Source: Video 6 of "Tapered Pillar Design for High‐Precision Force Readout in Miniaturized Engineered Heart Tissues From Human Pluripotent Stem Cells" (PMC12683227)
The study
The authors mix cardiomyocytes (70%), cardiac fibroblasts (15%) and endothelial cells (15%), all derived from one human iPSC line, in a collagen/Matrigel gel. They seed 2 µl around two flexible PDMS pillars in a 96-well plate, and compare straight (90°) with tapered (75° or 80°) pillars of different stiffness (10 to 16 N/m).

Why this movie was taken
It appears to be one of the recordings for the contraction assay, in which software tracks pillar displacement. It is a single transmitted-light view with no fluorescent marker; the yellow-red colour is not a reporter. The pillars are transparent and the cardiac tissue is opaque. The caption gives no details, so pillar angle, stiffness, culture day (7, 10 or 14 in the assays) and whether the tissue is electrically paced or unpaced are unknown. The methods state 10 s recordings at 100 frames per second, at 37 °C; many frames in this file are repeats, so its time step is uncertain. No scale bar.

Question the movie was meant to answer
Does the tissue move over the recording, with what timing, and do the pillars change position?

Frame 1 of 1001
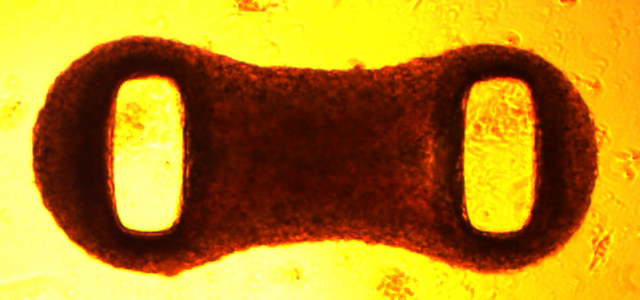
This is a miniature human heart muscle that has already pulled itself together into one continuous band anchored around two flexible pillars. The cardiomyocytes, fibroblasts and endothelial cells can't be told apart here, because without a label the packed tissue simply blocks the light while the pillars transmit it. In engineered tissues of this kind, the fibroblasts do most of the early work, pulling on collagen through actomyosin and shrinking the gel. The concave flanks between the pillars and the thick, closed collars around them fit that history: tension runs along the bridge, and the pillars keep it from collapsing further.

In a working tissue, an action potential spreads between cardiomyocytes through gap junctions, calcium enters and triggers more release from the sarcoplasmic reticulum, and sarcomeres shorten together. The force passes through cell junctions and matrix to the pillars, which bend inward and spring back as calcium is cleared. Pillar displacement times stiffness therefore gives an estimate of force, and its time course reports rate and relaxation.

For now the tissue is intact and seated on both pillars, with no visible tear or break in the bridge. One frame cannot say whether it is relaxed or mid-beat, so this pillar spacing is only a provisional reference.

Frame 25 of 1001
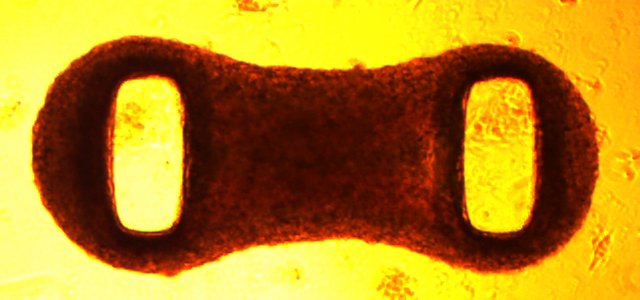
The muscle finishes relaxing from a beat that began before the recording, then rests. Over the first dozen frames both pillars spring outward, and their spacing grows by about 0.1% of its length before it levels off; debris around the tissue moves far less. The movement slows as it nears its end and is followed by stillness, as expected when calcium is pumped back into the sarcoplasmic reticulum by SERCA or expelled by sodium-calcium exchange, cross-bridges detach and the bent pillars recoil. The bridge also slims slightly, as a tissue of nearly constant volume should when it lengthens.

Rest does not mean zero tension: compacted collagen and the fibroblasts' actomyosin probably still pull steadily against the pillars, and a constant load like that would not show up as movement.

At the stated recording rate the recoil ends within about 0.12 s and the quiet that follows has lasted a similar time. The first frame was therefore partly contracted, and the current frame is the better resting reference.

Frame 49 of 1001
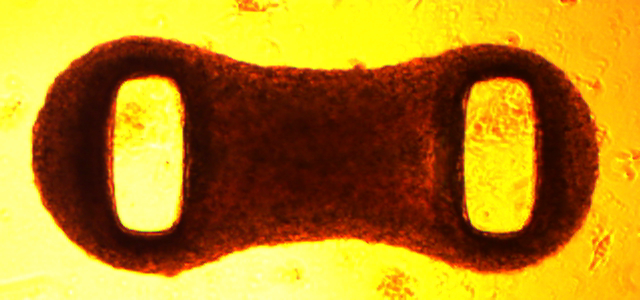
The tissue remains mechanically quiet: both pillars keep their spacing, and the bridge texture beside the pillar, where shortening should show as cells sliding past the fixed edge, holds its place. No twitch begins or ends here.

If the stated frame rate applies, the stillness has now lasted about a third of a second since the pillars finished recoiling. Because it follows a recoil, this is diastole and not a sustained contraction. Spontaneously beating iPSC-derived heart tissues often go a second or more between beats, so this pause says nothing against excitability. If the tissue is unpaced, pacemaker-like cardiomyocytes may be depolarising slowly towards threshold through funny current and sodium-calcium exchange; if it is paced, the cells would be waiting for the next stimulus. Neither process is visible without a voltage or calcium reporter.

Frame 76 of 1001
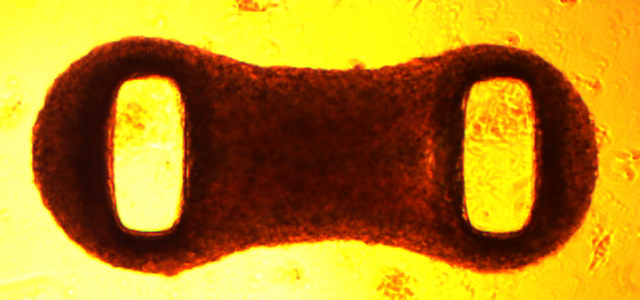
The muscle leaves rest and contracts. Both pillars start moving toward each other near frame 63, and by the current frame their outlines are about 0.2% closer together while the surrounding debris stays put. The bridge texture slides toward the middle from both ends and the bridge widens slightly. Opposite movement at the two ends cannot come from drift, and shortening with widening is what an active muscle of nearly constant volume should do.

An action potential has probably spread through the coupled cardiomyocytes, and calcium binding to troponin is letting myosin pull on actin. The tissue beside the right pillar moves inward farther than the pillar itself, so the attachment at the pillar face is being stretched; thinning there would let more light through and may explain why the translucent strip brightens. The outer end of the left collar at first edges slightly outward, perhaps because the collar tilts as its pillar starts to bend.

At the stated rate the movement has been building for about 0.13 s, a normal pace for the rising phase of a cardiac twitch.

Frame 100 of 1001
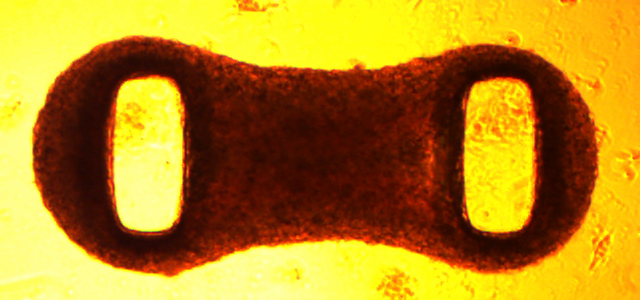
The muscle completes its contraction and starts to relax. The pillars are closest near frame 85, their outlines about 0.24% nearer than at rest, and marks seen within the outlines move inward about twice as far, perhaps because they lie nearer the free pillar tips. The pillars then spring back, and by the current frame about half of the movement has been recovered. Inward movement followed by recoil makes this a real beat, not a tilt or refocus of resting tissue.

At the stated rate the force rises for about 0.22 s from onset to peak, close to the roughly 0.17 s reported for another iPSC cardiomyocyte-fibroblast tissue (PMC10828555). Calcium removal and cross-bridge detachment are probably now outpacing release, so the pillars can return the stored load.

The bridge at peak is shorter and slightly wider than at rest. The outer end of the left collar keeps moving inward while the pillars are already recoiling, so the collar lags the pillar it surrounds. The strip inside the right pillar fades as relaxation proceeds.

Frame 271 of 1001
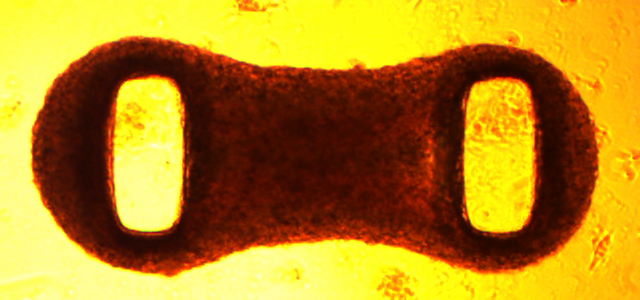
The tissue is a regularly beating muscle, and at the current frame it is about halfway into a new contraction. It finishes relaxing by about frame 110 and rests. It then contracts again from near frame 163, peaks near 185, recoils and rests, and a further contraction starts near 263. The two onsets are 100 frames apart, near one second at the stated rate, which pacing or steady spontaneous activity could produce.

The beat in the middle of this interval moves the pillars as far as the previous one, so calcium release and the sarcomeres' response are probably much the same each time. It takes about 22 frames to build and about as long to subside, with the pillars back at their resting spacing before the next beat. Calcium removal therefore keeps pace with each release at this rate. The flanks take longer to settle than the pillars, perhaps because the matrix is viscoelastic.

The outer end of the left collar again edges slightly outward early in the beat although the pillars are moving together, so collar position alone is a poor gauge of contraction. Resting spacing is unchanged, and nothing suggests lasting remodelling or damage.

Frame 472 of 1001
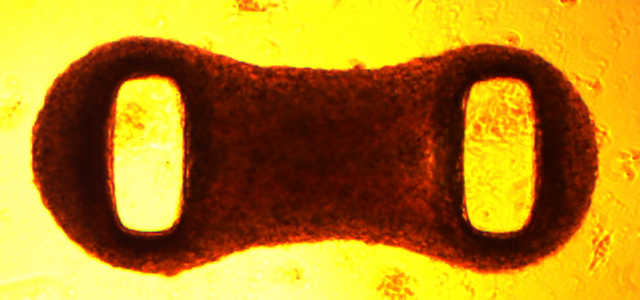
The tissue keeps beating with a stable resting state, and the current frame again falls about halfway up a contraction, which is why it resembles frame 271. Pillar spacing is least near frames 285 and 385 and returns fully in between, to the same resting value each time, with no visible gain in resting tension or slippage. In the second of these beats the translucent strip inside the right pillar brightens around frames 373 to 398, while the tissue seam along the left pillar's inner face also changes. Both fade by about 435, followed by quiet until a new contraction starts near 463.

Both pillars move inward together and the surroundings stay steady, so this is coordinated contraction and not a focus shift. The beats come 100 frames apart, near one second at the stated rate, and differ in size by only about 1%. That regularity suggests pacing or a steady spontaneous pacemaker. The quiet phase probably reflects calcium removal before the next action potential.

The pillar movement stays around a quarter of a percent of the spacing. Without a length scale and this pillar's stiffness it cannot be turned into force.

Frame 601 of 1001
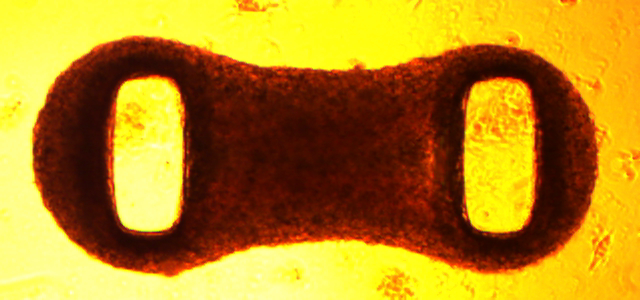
The muscle is now more than halfway through relaxation, after completing the contraction under way at frame 472 and one more. The pillars were closest near frames 485 and 585, with full rest between, and by the current frame about 60% of the latest movement has been recovered. Each contraction is as large as the earlier ones and they remain 100 frames apart, so regular action potentials are probably releasing similar amounts of calcium each time.

The pillars are slightly farther apart than at frame 472, yet the outer end of the left collar and part of the upper flank sit closer to the bridge. These parts of the tissue move on their own schedule: the collar's outer end edges outward as the pillars begin to bend, then reaches its innermost position only as they recoil. A viscoelastic lag or a tilt of the collar around its pillar could produce this. The inward collar therefore marks relaxation here, not extra active tension.

The seam beside the left pillar looks much the same at frames 502 and 601, and differs at 576 to 589, when the tissue was contracted. The bridge and its attachments stay intact, with no sign of slippage or lasting tightening.

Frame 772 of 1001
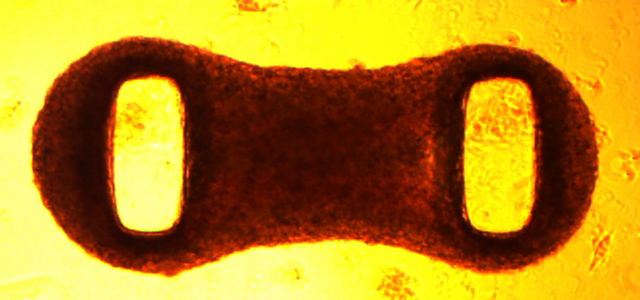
The tissue is about halfway into a new contraction. After frame 601 it finished relaxing within about ten frames, rested, and completed one full beat peaking near frame 685; the present beat began near frame 763. The outer ends of both collars sit farther apart than at frame 601, but the pillars themselves are closer together, so this is the early phase of a beat and not diastole. The collar ends have simply not yet followed the pillars inward.

With a cycle of 100 frames, frames 271, 472 and 772 all fall on the rising side of a beat, while 100 and 601 fall on the relaxing side, as frame 1 did. The pillars return to the same resting spacing after each beat and reach the same peak, which argues against creeping shortening, loss of grip or fatigue.

The upper flank moves slightly outward while the lower flank moves outward more. Shortening at nearly constant volume should widen the bridge, so this fits contraction. The early spread of calcium-activated sarcomeres through the whole bridge is probable, but no reporter shows it.

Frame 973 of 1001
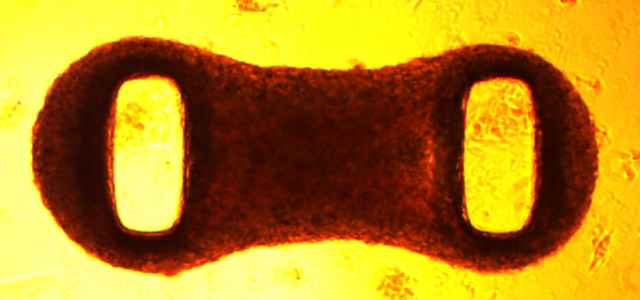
The tissue is again partway into a contraction, a little more than halfway to its peak. Since frame 772 it has completed that beat, peaking near 785, and another peaking near 885, and has rested fully between them; the present beat began near 963. Resting pillar spacing matches that of earlier cycles, so the muscle shows no visible rise in resting tension, slippage or tearing. Stable diastole suggests that calcium removal keeps pace with each release and that the matrix anchorage bears the repeated load.

The tissue seam inside the left pillar and the strip inside the right pillar are changed around frame 886, at the peak of that beat, and return to their resting look before the current contraction alters them again. This falls about 300 frames after the similar change at 576 to 589, which supports a steady beat near one per second at the stated rate, whether paced or spontaneous. The peak lies near frame 86 of each 100-frame cycle, so frame 601, well after the peak, was in relaxation.

Peak pillar movement has stayed within about 1% from beat to beat, so there is no gradual weakening over these seconds.

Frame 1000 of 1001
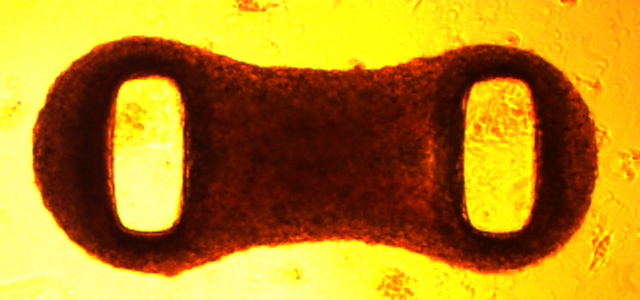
The muscle completes the contraction under way at frame 973 and is about halfway through relaxing when the recording ends. The pillars are closest near frame 985, as close as in earlier beats, then spring outward. In the last frames the outer end of the left collar and the upper flank move inward and the strip inside the right pillar dims. The same combination accompanied recoil at frame 601, so these are signs of relaxation and not of a new beat.

Calcium is probably being cleared and cross-bridges detaching, so the load stored in the bent pillars stretches the bridge back toward its resting length. The late inward movement of the collar's outer end again suggests that the collar follows its pillar with a delay, or tilts around it. The recoil is incomplete at the cut, so this frame should not be used as a resting reference.

The tissue remains intact on both pillars, with no weakening from beat to beat. Its force still needs a length scale and the pillar stiffness.

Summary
Human iPSC-derived cardiomyocytes, working with fibroblasts and endothelial cells in a compacted matrix, form a bridge that beats steadily and pulls two flexible pillars together. In tissue like this, action potentials release calcium, sarcomeres shorten, and the pillars store and return the load. Neither voltage nor calcium is visible here.

The recording opens in the relaxing half of one beat and contains ten more contractions, beginning near frames 63, 163 and so on to 963, with peaks near 85, 185 and so on to 985. Each builds over about 22 frames and subsides over about 24. At the stated rate that is roughly 0.22 s up and 0.24 s down, close to the 0.17 and 0.24 s reported for another iPSC cardiomyocyte-fibroblast tissue (PMC10828555). Between beats the tissue rests for about half the cycle. The last beat is cut off halfway through its relaxation.

Frames 76, 271, 472, 772 and 973 catch the tissue contracting; frames 1, 100, 601 and 1000 catch it relaxing. Frames 25 and 49 show rest and are the right baseline.

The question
The movie answers it. The tissue moves rhythmically, with beats 100.1 frames apart, varying by only a fraction of a frame, and none missed: about one per second at the stated rate. The pillars do change position. They move toward each other in every beat and return to the same resting spacing, while debris nearby drifts only slightly. The outlines close by about 0.24% of the distance between pillar centres, and marks seen within them by about 0.54%, perhaps because these lie nearer the tips. This is too small to judge reliably by eye. Peak movement varies by less than 2% over ten beats, so there is no sign of fatigue or slippage.

Seconds depend on the stated frame rate, and force on a length scale and this pillar's stiffness, neither of which is given.

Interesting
1. Five other recordings from the same study, of different-looking tissues, also beat about every 100 frames, though each starts at a different point in the cycle. Independent pacemakers would rarely agree so closely, so the tissues are probably electrically paced at 1 Hz and following every stimulus. Confidence is high, though no stimulus mark is visible. Stopping or changing the pacing would test it.

2. The middle of the bridge shortens by about 1.4% and widens by about 0.9%, which fits a muscle of nearly constant volume. It shortens more than the pillars approach, so tissue at the pillar faces must be stretched, and some shortening does not reach the pillars. Tissue beside the right pillar slides inward about twice as far as tissue beside the left, and the left collar is about a quarter thicker. Uneven seeding or compaction might make strain uneven. Confidence in the movement is fairly high, in its cause low. Regional strain maps across replicates, with sections stained for troponin, vimentin and collagen, would test it.

3. The outer end of the left collar edges outward as a beat begins and is farthest inward only when the pillars are already half recoiled. This could be viscoelastic lag, or a tilt of the collar around its bending pillar. Confidence in the timing is high, in the cause low. Side-view imaging at several pacing rates would separate them: viscoelastic lag should change with rate, whereas tilt should follow pillar bending.

